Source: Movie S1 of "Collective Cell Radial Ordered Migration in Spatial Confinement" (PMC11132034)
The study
The authors plate NIH3T3 mouse fibroblasts on micropatterned glass, where fibronectin-coated adhesive areas of different sizes and shapes are surrounded by a non-adhesive PLL-PEG barrier. They film the cells for days, follow individual cells and the whole group, and compare the films with simulations.

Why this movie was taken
It is the basic description of cells kept confined to one circular pattern, 400 µm in diameter. Cells were treated with mitomycin to block proliferation, and no external gradient or cue was applied. Single panel: grey is the transmitted-light (differential interference contrast) image, blue is Hoechst 33342, which labels nuclei. The clock at top left appears to read hours:minutes:seconds, from 00:00:00 to 59:50:00, so about 10 min per frame. No scale bar is visible in the frames shown; the circle's diameter gives the scale. Two other movies use the same pattern size under other conditions, but the file's caption says Movie 1.

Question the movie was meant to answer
How do the positions, movements and distribution of the cells within the circle change, if at all, over about 60 h of confinement?

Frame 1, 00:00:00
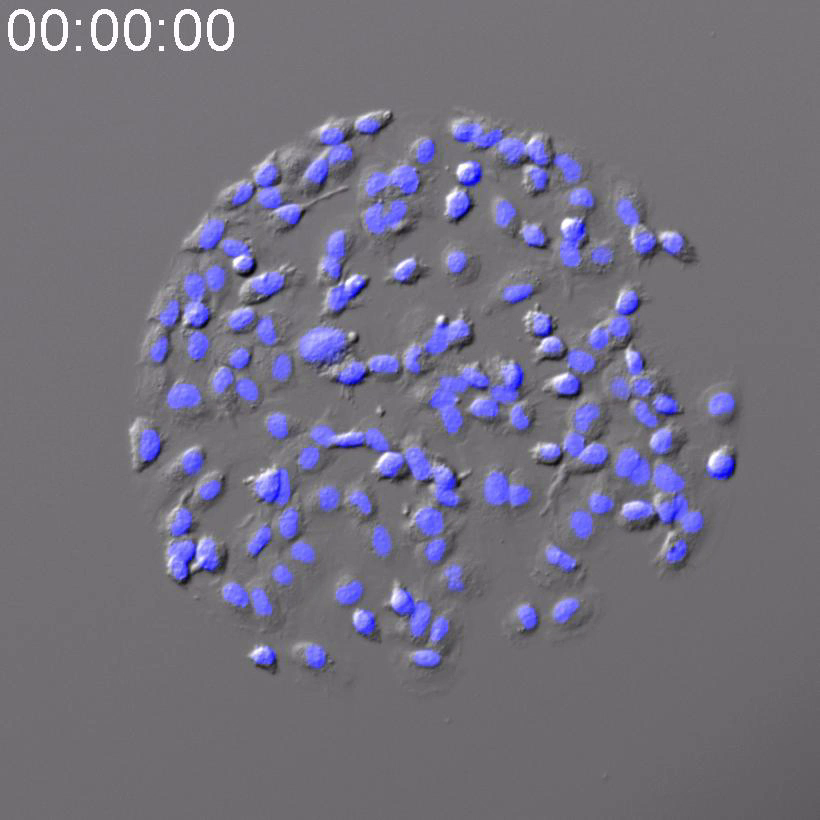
NIH3T3 fibroblasts crawl by pushing out actin-rich lamellipodia, gripping fibronectin through integrins and pulling with actomyosin. Here the PLL-PEG around the 400 µm disc offers integrins nothing to hold, so a cell reaching the rim has to stop, turn or slide along it. Fibroblasts generally form weaker, more transient contacts than epithelial cells, and many repolarise away from a neighbour they touch (contact inhibition of locomotion). Mitomycin crosslinks DNA and blocks division, so later changes in local density should come mainly from movement, or from cell loss. With no external cue, the experiment asks whether motility, cell contacts and the boundary alone can reorganise the group.

At the start, well over a hundred Hoechst-labelled nuclei are scattered through both centre and periphery, in small clusters with bare substrate between them. The population is patchy but has no obvious centre-to-edge pattern. Some cells already line the upper and left rim, tracing the adhesive border, while stretches of the right and lower rim are nearly empty. Many cells are flat with thin skirts of lamella; others are rounded or knobbly, probably still spreading after seeding or retracting. One nucleus is far larger than the rest, probably polyploid. A single frame cannot show who is moving.

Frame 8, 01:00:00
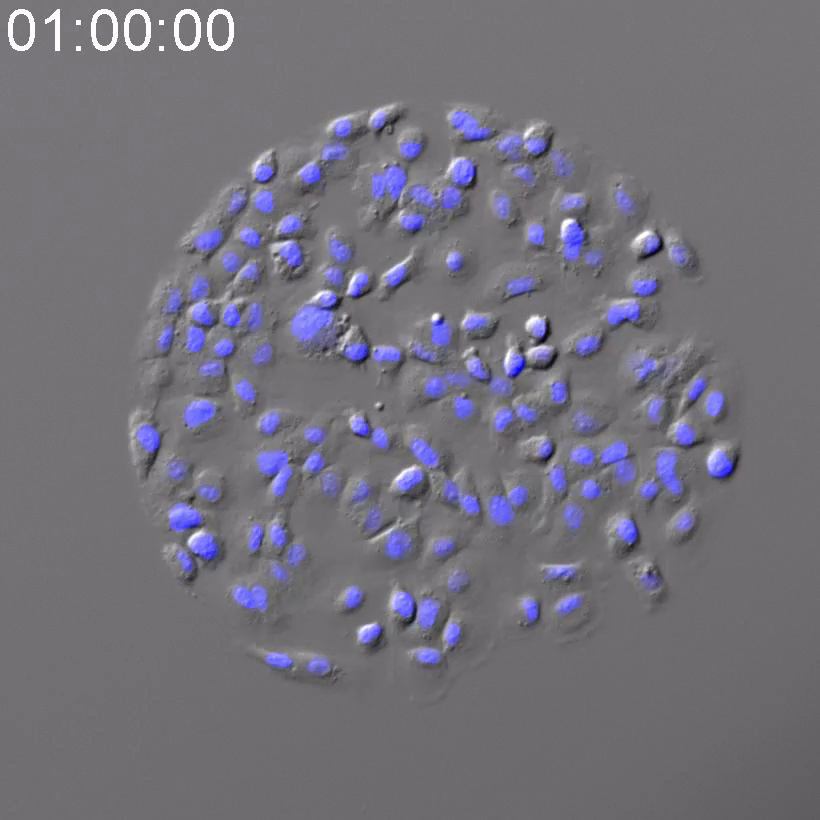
The fibroblasts are settling and starting to explore, with little long-range travel yet. Many knobbly cells have pulled in their spikes and flattened into broad lamellae, probably as Rac-driven actin assembly and new integrin adhesions spread them on fibronectin. Several nuclei look larger and dimmer, as expected if spreading flattens them, though focus or bleaching could contribute.

Many nuclei that can be followed shift about one nuclear length, roughly 10–20 µm, in differing directions. The tight groups near the centre and upper part of the disc loosen as their members separate. Weak contacts and repolarisation after collision could explain this, but so could independent crawling.

On the sparse right side, cells extend into bare fibronectin and partly fill the gap. At the lower-left rim, two separate cells meet and lengthen along the border, consistent with the barrier allowing only tangential protrusion. A rounded cell at the right edge stays put, probably poorly spread. The group is more evenly dispersed locally, with no clear net drift inward or outward.

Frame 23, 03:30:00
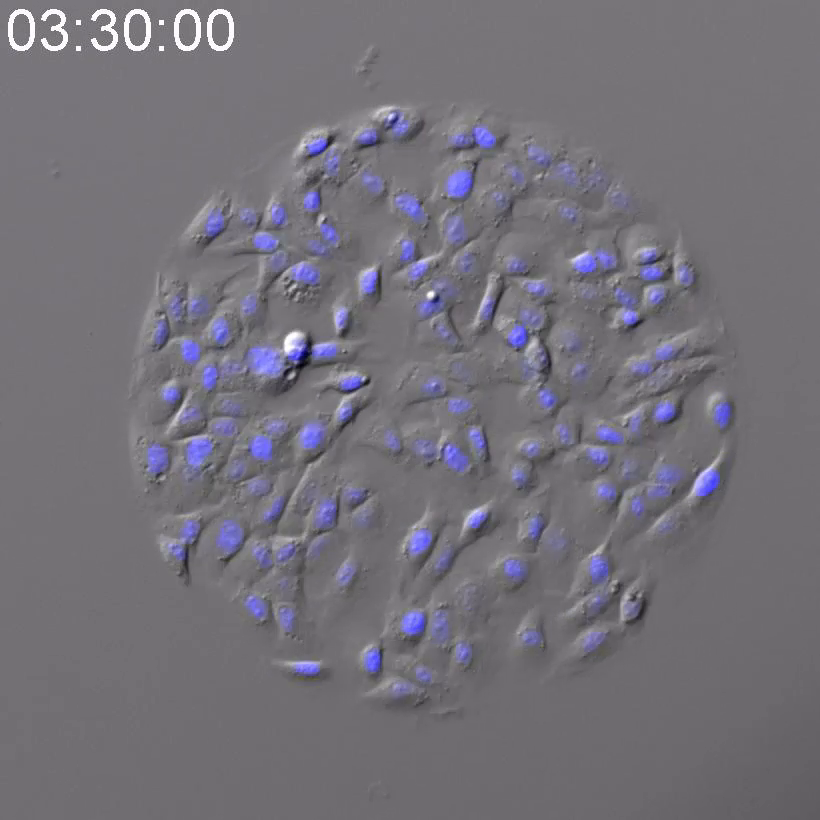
The fibroblasts have moved from spreading to polarised migration. Many previously compact cells are now spindles or wedges with a broad front and drawn-out tail, especially in the lower half and along the right side. Rac-driven protrusion at one end and RhoA/myosin-driven retraction at the other probably build this asymmetry. Long axes match among some neighbours but not across the disc, and cells still head in different directions.

At the lower-left rim, the paired cells move apart along the border, their nuclei going from roughly 25 to 60 µm apart. This fits repolarisation after contact, with the barrier limiting escape to the tangential direction. The right-edge cell I called poorly spread has since polarised, so it was only slow to spread.

Beside the giant-nucleus cell, a neighbour rounds into a refractile, lobed body, probably dying or detaching; its fate is unresolved. Elsewhere cells thin out and occupy formerly sparse right and lower areas, leaving a small central gap but no clear centre-to-edge bias.

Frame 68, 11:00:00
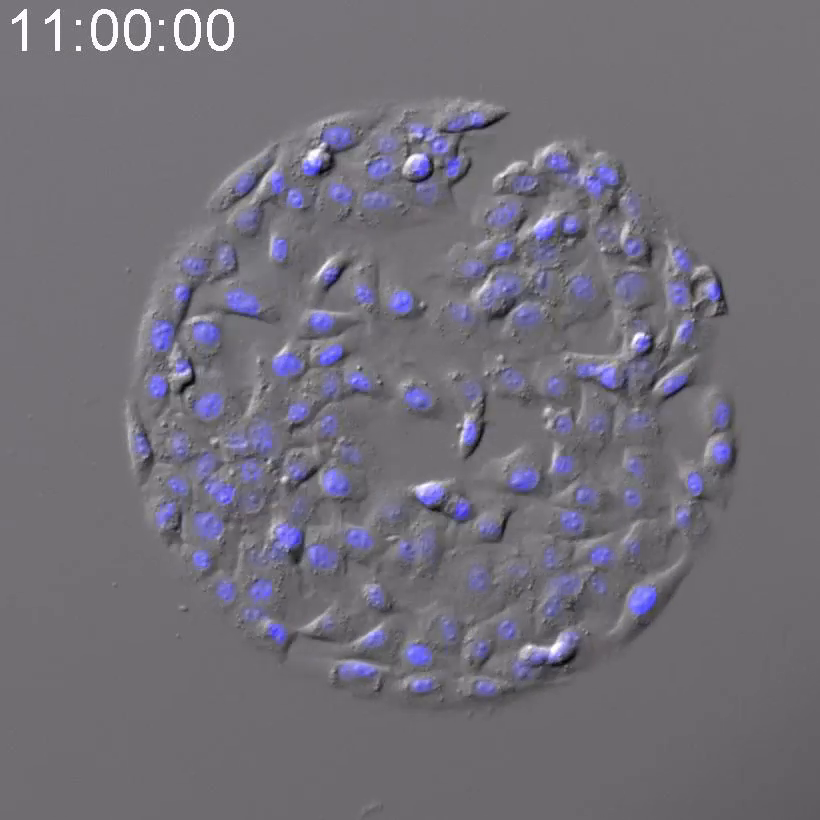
The fibroblasts first cover the disc almost completely, then part of the sheet tears open. Up to about 09:50, cells spread and mix until thin lamellae leave only small gaps; bare patches then widen near the centre, and between 10:50 and 11:00 a notch opens at the upper rim. Thick, sharply edged cells border the notch, and a thin spindle is left in the central gap. Opening within one 10-minute interval suggests stored actomyosin tension recoiling when a contact or adhesion fails, rather than cells simply crawling apart, though force is not measured.

More cells now lie along the lower and right borders. One cell with a large, bright nucleus slides roughly 90 µm down the right-lower rim, with a pause midway, showing the barrier redirecting migration tangentially. The outermost quarter of the disc's area holds about 25% of nuclei, up from 17% at 03:30, while the very centre has thinned to roughly half the average density. The rim has therefore only caught up with the rest, so this is not a ring.

Several cells round up in different places. Some may be dying, detaching or dividing; rounding alone cannot say which.

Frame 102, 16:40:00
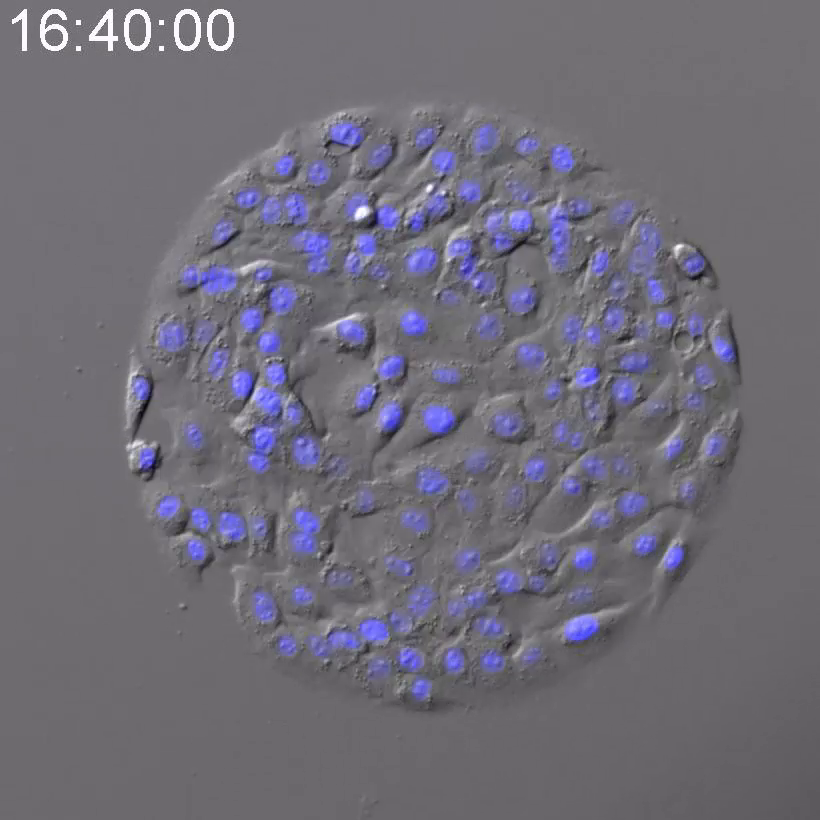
The fibroblasts reseal the openings and keep remodelling the sheet, so the notch at 11:00 was a reversible fluctuation, not the start of lasting disruption as I had implied. Cells bordering it spread back along the upper rim and largely close it within about an hour. Lamellipodial protrusion into free fibronectin probably does this, with retraction opening space elsewhere: by 16:40 the lower-left border is scalloped and a new gap lies left of centre, beside a cord of bunched cells.

Nuclei change neighbours with no shared direction, and the large, bright-nucleus cell continues around the lower-right rim, roughly 45 µm. Rim occupation has reversed: the outermost quarter of the area falls from about 25% to 18% of nuclei, and nuclei are now densest in a broad zone about halfway to two-thirds of the way out.

One cell above the centre divides despite mitomycin. It becomes a refractile oval with compact Hoechst by 15:20, and two small chromatin masses move apart by 15:40. My assumption that only movement and loss change density therefore does not fully hold. The bright lobed cells at the lower rim lose their rounded form within an hour, probably by respreading. A refractile ball near the top persists, perhaps a dying cell or remnant carried by neighbours.

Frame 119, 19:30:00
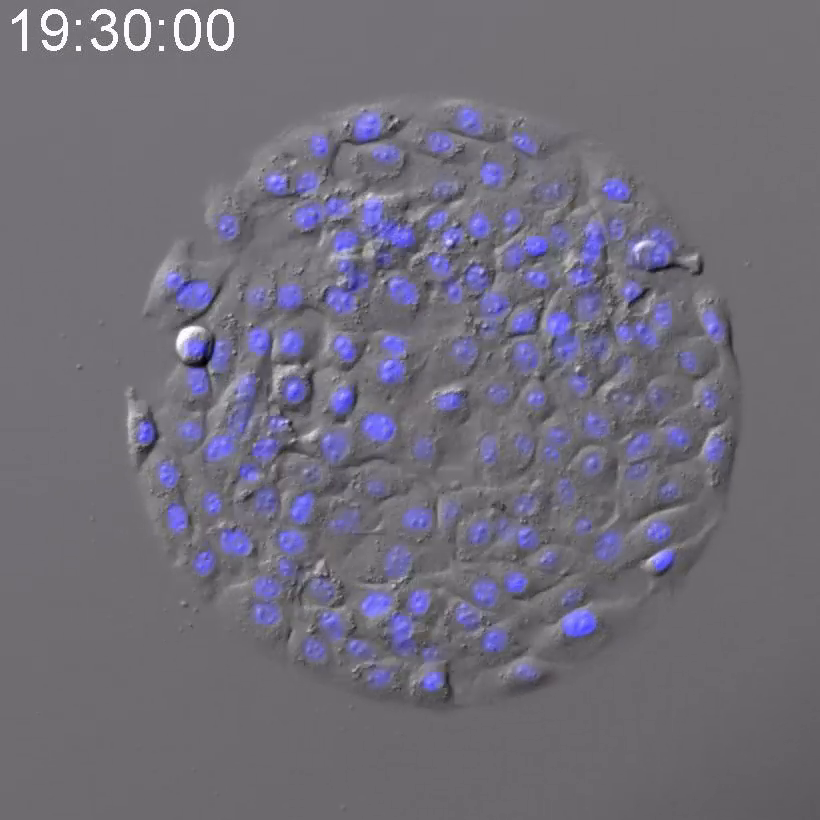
More fibroblasts divide despite mitomycin, so the block is clearly leaky. Near the centre, a flat cell becomes a smooth, refractile sphere by 17:10; its Hoechst signal splits into two masses at 17:20, and at 17:30 two touching lobes each carry one. A neighbour just below pulls in its tails, is a sphere by 17:20, starts to elongate its chromatin at 17:40 and leaves two separate nuclei by 18:10. Mitotic cortical tension would round these cells, the spindle part the chromosomes and an actomyosin ring pinch between them; both pairs then flatten back into the sheet. Another sphere stands at the left rim at 19:30, its fate unknown.

Meanwhile, cells refill the left-central gap and lower-left border. A right-rim notch around 18:30–19:00 largely closes, while new breaks open along the upper-left rim. Nuclei crowd the upper interior, and the large-nucleus rim cell stays nearly still. The outermost quarter of the area holds about 15% of nuclei, slightly less than at 16:40, so cells are not collecting along the barrier.

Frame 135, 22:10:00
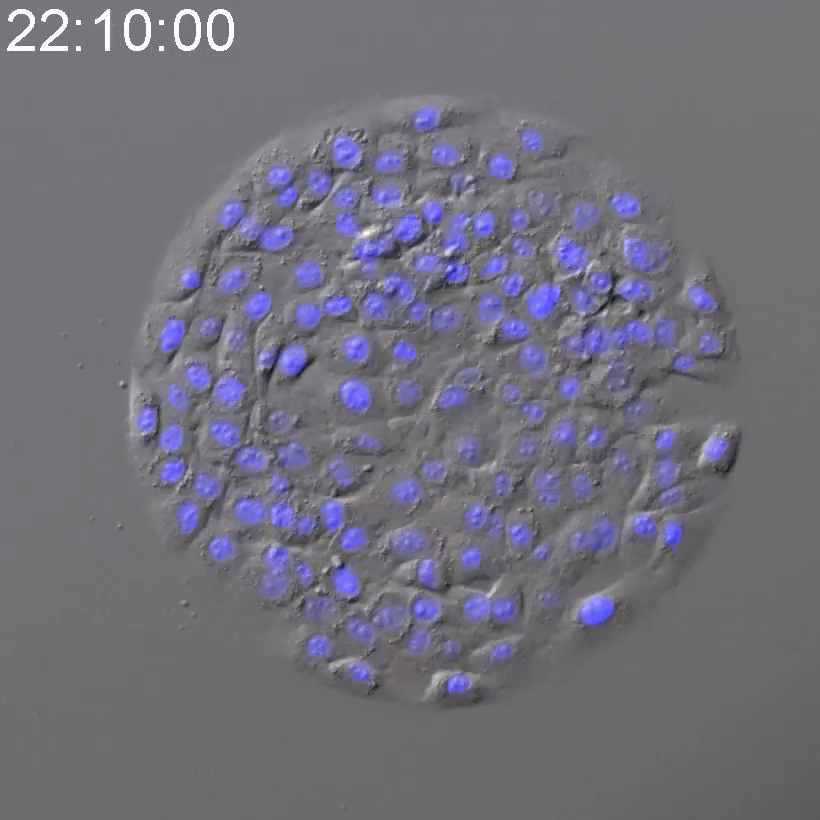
The fibroblasts keep covering the disc as a fluctuating sheet while nuclei begin to leave the rim. The outermost quarter of the area drops from about 15% to 12% of nuclei, with losses on all sides, although lamellae still cover it. Cell bodies are therefore drawing in without the sheet giving up the edge.

Along the upper-left rim, cells stretch into thin arcs by 20:00 and restore a nearly continuous border by 20:50, probably through lamellipodia re-advancing over fibronectin. The right rim then opens between 22:00 and 22:10, leaving a compact cell beside the notch. Such sudden opening suggests recoil after a failed contact or adhesion, though force is not measured.

The left-rim sphere becomes a bright lobe beside a darker, nucleus-bearing one at 20:00 and flattens away by 20:50. An extra nucleus appears there, so it probably divided.

Inside, cells left of centre lengthen into a strand roughly parallel to the nearby rim, bordering a broad, thin lamella. Nuclei are a little sparse at the very centre and densest about halfway to two-thirds of the way out; the strand's alignment is local. The large-nucleus cell creeps back up the lower-right rim by roughly 15 µm, so its direction along the barrier is reversible.

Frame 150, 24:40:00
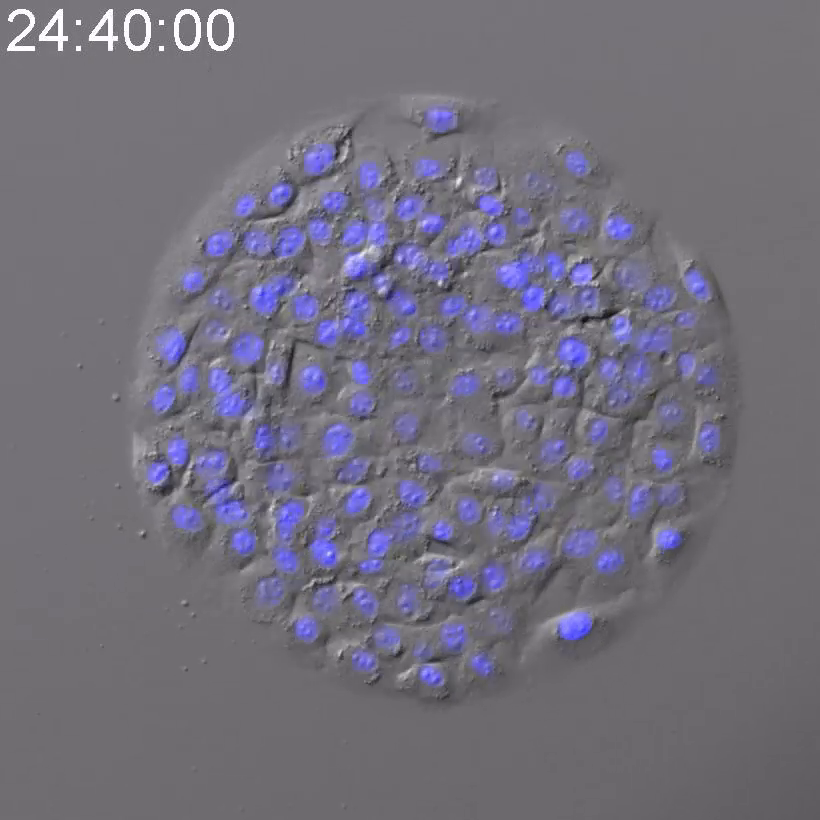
The fibroblasts remain a motile, nearly confluent sheet, but their nuclei are withdrawing from the border. The outermost quarter of the area now holds about 8% of nuclei, down from 12% at 22:10, and all four sides keep only thinly nucleated lamellae next to the barrier. Inward pulling by connected neighbours or inward crawling could do this; the loss is gradual, so no single retraction explains it.

The edge still fails and heals. The cell beside the right-rim notch spreads back over free fibronectin by 23:00, probably by lamellipodial advance. The upper-right rim is intact at 24:00 but recoils by 24:10 into a scalloped gap with a thick, bright border, fast enough to suggest actomyosin contraction after adhesions let go. By 24:40 a thin lamella largely covers it again.

Cells slide along the barrier without a shared rotation. The large-nucleus cell reverses again, moving about 15 µm toward the bottom, mostly after 23:00, while a left-rim cell travels roughly 35 µm the opposite way around the disc.

Left of centre, the strand shortens to one straight-sided spindle as neighbours spread and shift, so its alignment was local. Nuclei remain more crowded in the upper interior.

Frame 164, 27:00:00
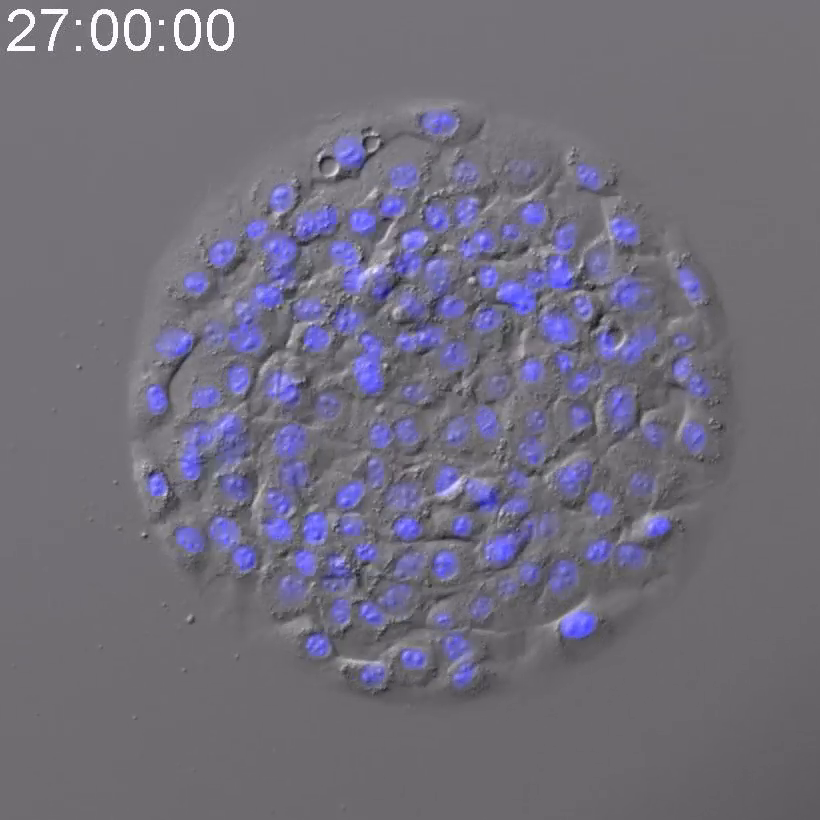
The fibroblasts keep thickening the interior while only a few anchored cells remain at the rim. The inner half of the radius, a quarter of the area, rises from about 29% to 33% of nuclei, and the outermost quarter holds only about 7%. The nuclei still right at the top, right and left borders, including the large nucleus at lower right, shift only a few micrometres, whereas interior nuclei regroup within 20–30 minutes. Adhesive anchoring along the barrier could steady these last edge cells, though they have paused before. At the left rim, a cell draws up a thick, concave margin by about 26:10, suggesting tension along a contractile edge.

Left of centre, the straight spindle broadens and disappears after 25:00, so that alignment was transient. Elsewhere, nuclei overlap and two bright, ridged cells appear raised above the sheet, probably crawling over neighbours as crowding limits free substrate.

At the upper-left rim, one cell moves roughly 20 µm toward the top as small vesicles give way to two large vacuoles, perhaps fused macropinosomes or a sign of stress.

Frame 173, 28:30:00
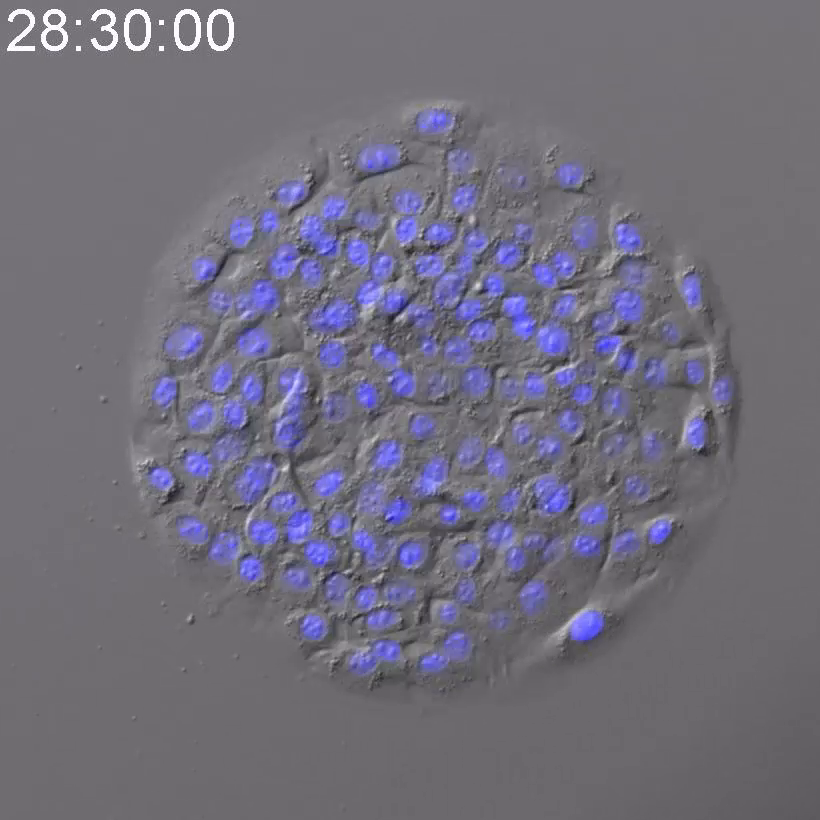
The fibroblasts resolve crowding by sliding past and briefly over one another while density shifts further inward. The inner quarter of the area now holds about 35% of nuclei and the outermost quarter about 6%, so the disc already has a crowded interior and a nucleus-poor border, even though lamellae keep the sheet nearly continuous.

Near the centre, two overlapping nuclei separate side by side around 28:00, and the raised cell below them loses its bright ridge, so these overlaps are transient. Left of centre, another cell draws into a tall spindle after 27:50, roughly parallel to the nearby rim, with a thin cord running down from it. Contractility probably lifts it as neighbours press in; alignment recurs here, but remains local.

At the right rim, one cell moves outward about 15–20 µm and thickens along the barrier by 27:50, so individual cells still go against the inward trend. The large-nucleus cell barely moves, and the left rim's concave margin is refilled.

The upper-left rim cell loses both vacuoles by 27:50 while moving another 20 µm toward the top, which argues against lethal stress and fits macropinosomes that shrank or emptied.

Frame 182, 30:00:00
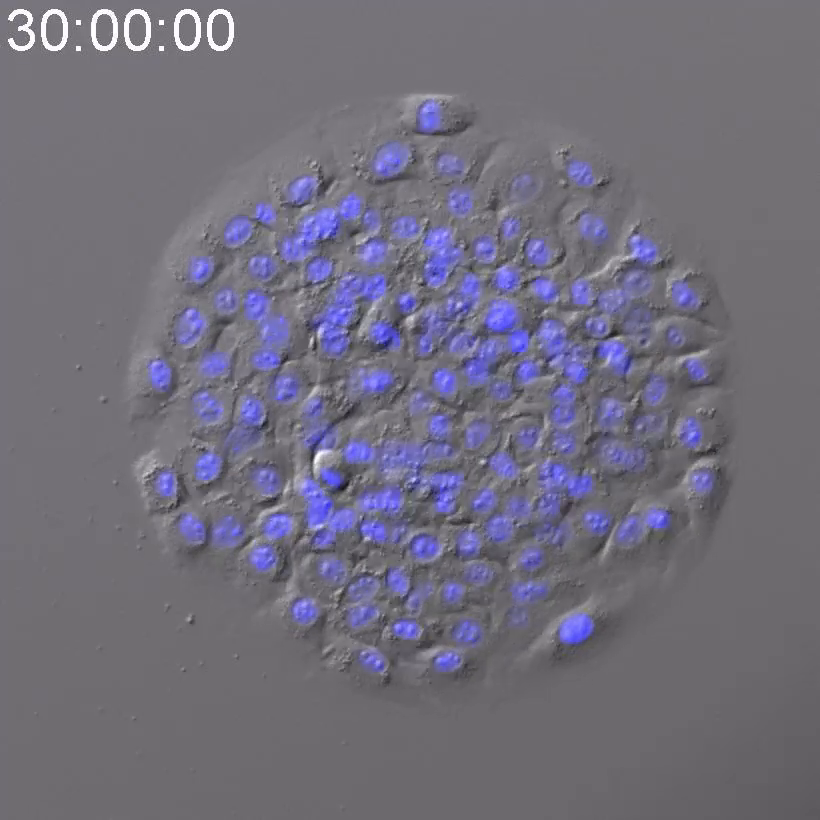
One fibroblast left of centre appears to enter mitosis. An oval cell at 29:10 becomes a smooth, refractile sphere by 29:50, and its Hoechst signal is a compact, bright bar resembling a metaphase plate. Mitotic cells round up as adhesions weaken and cortical actomyosin tension and internal pressure rise. It may be another cell that escapes the mitomycin block, but its chromosomes have not visibly separated by 30:00, so arrest or a dying cell with condensed chromatin remains possible.

The nearby tall spindle flattens as nuclei regroup around it, so that alignment was again brief. At the right rim, a cell slides about 60 µm toward the bottom, mainly between 29:10 and 29:50, passing between its neighbour and the barrier. Contact therefore did not make it turn back, and the edge allows rapid tangential migration. A small notch opens at the left rim by 29:50, beside a compact cell. Interior nuclei overlap in clumps while the few rim cells stay spread out; the inner quarter of the area rises to about 38% of nuclei.

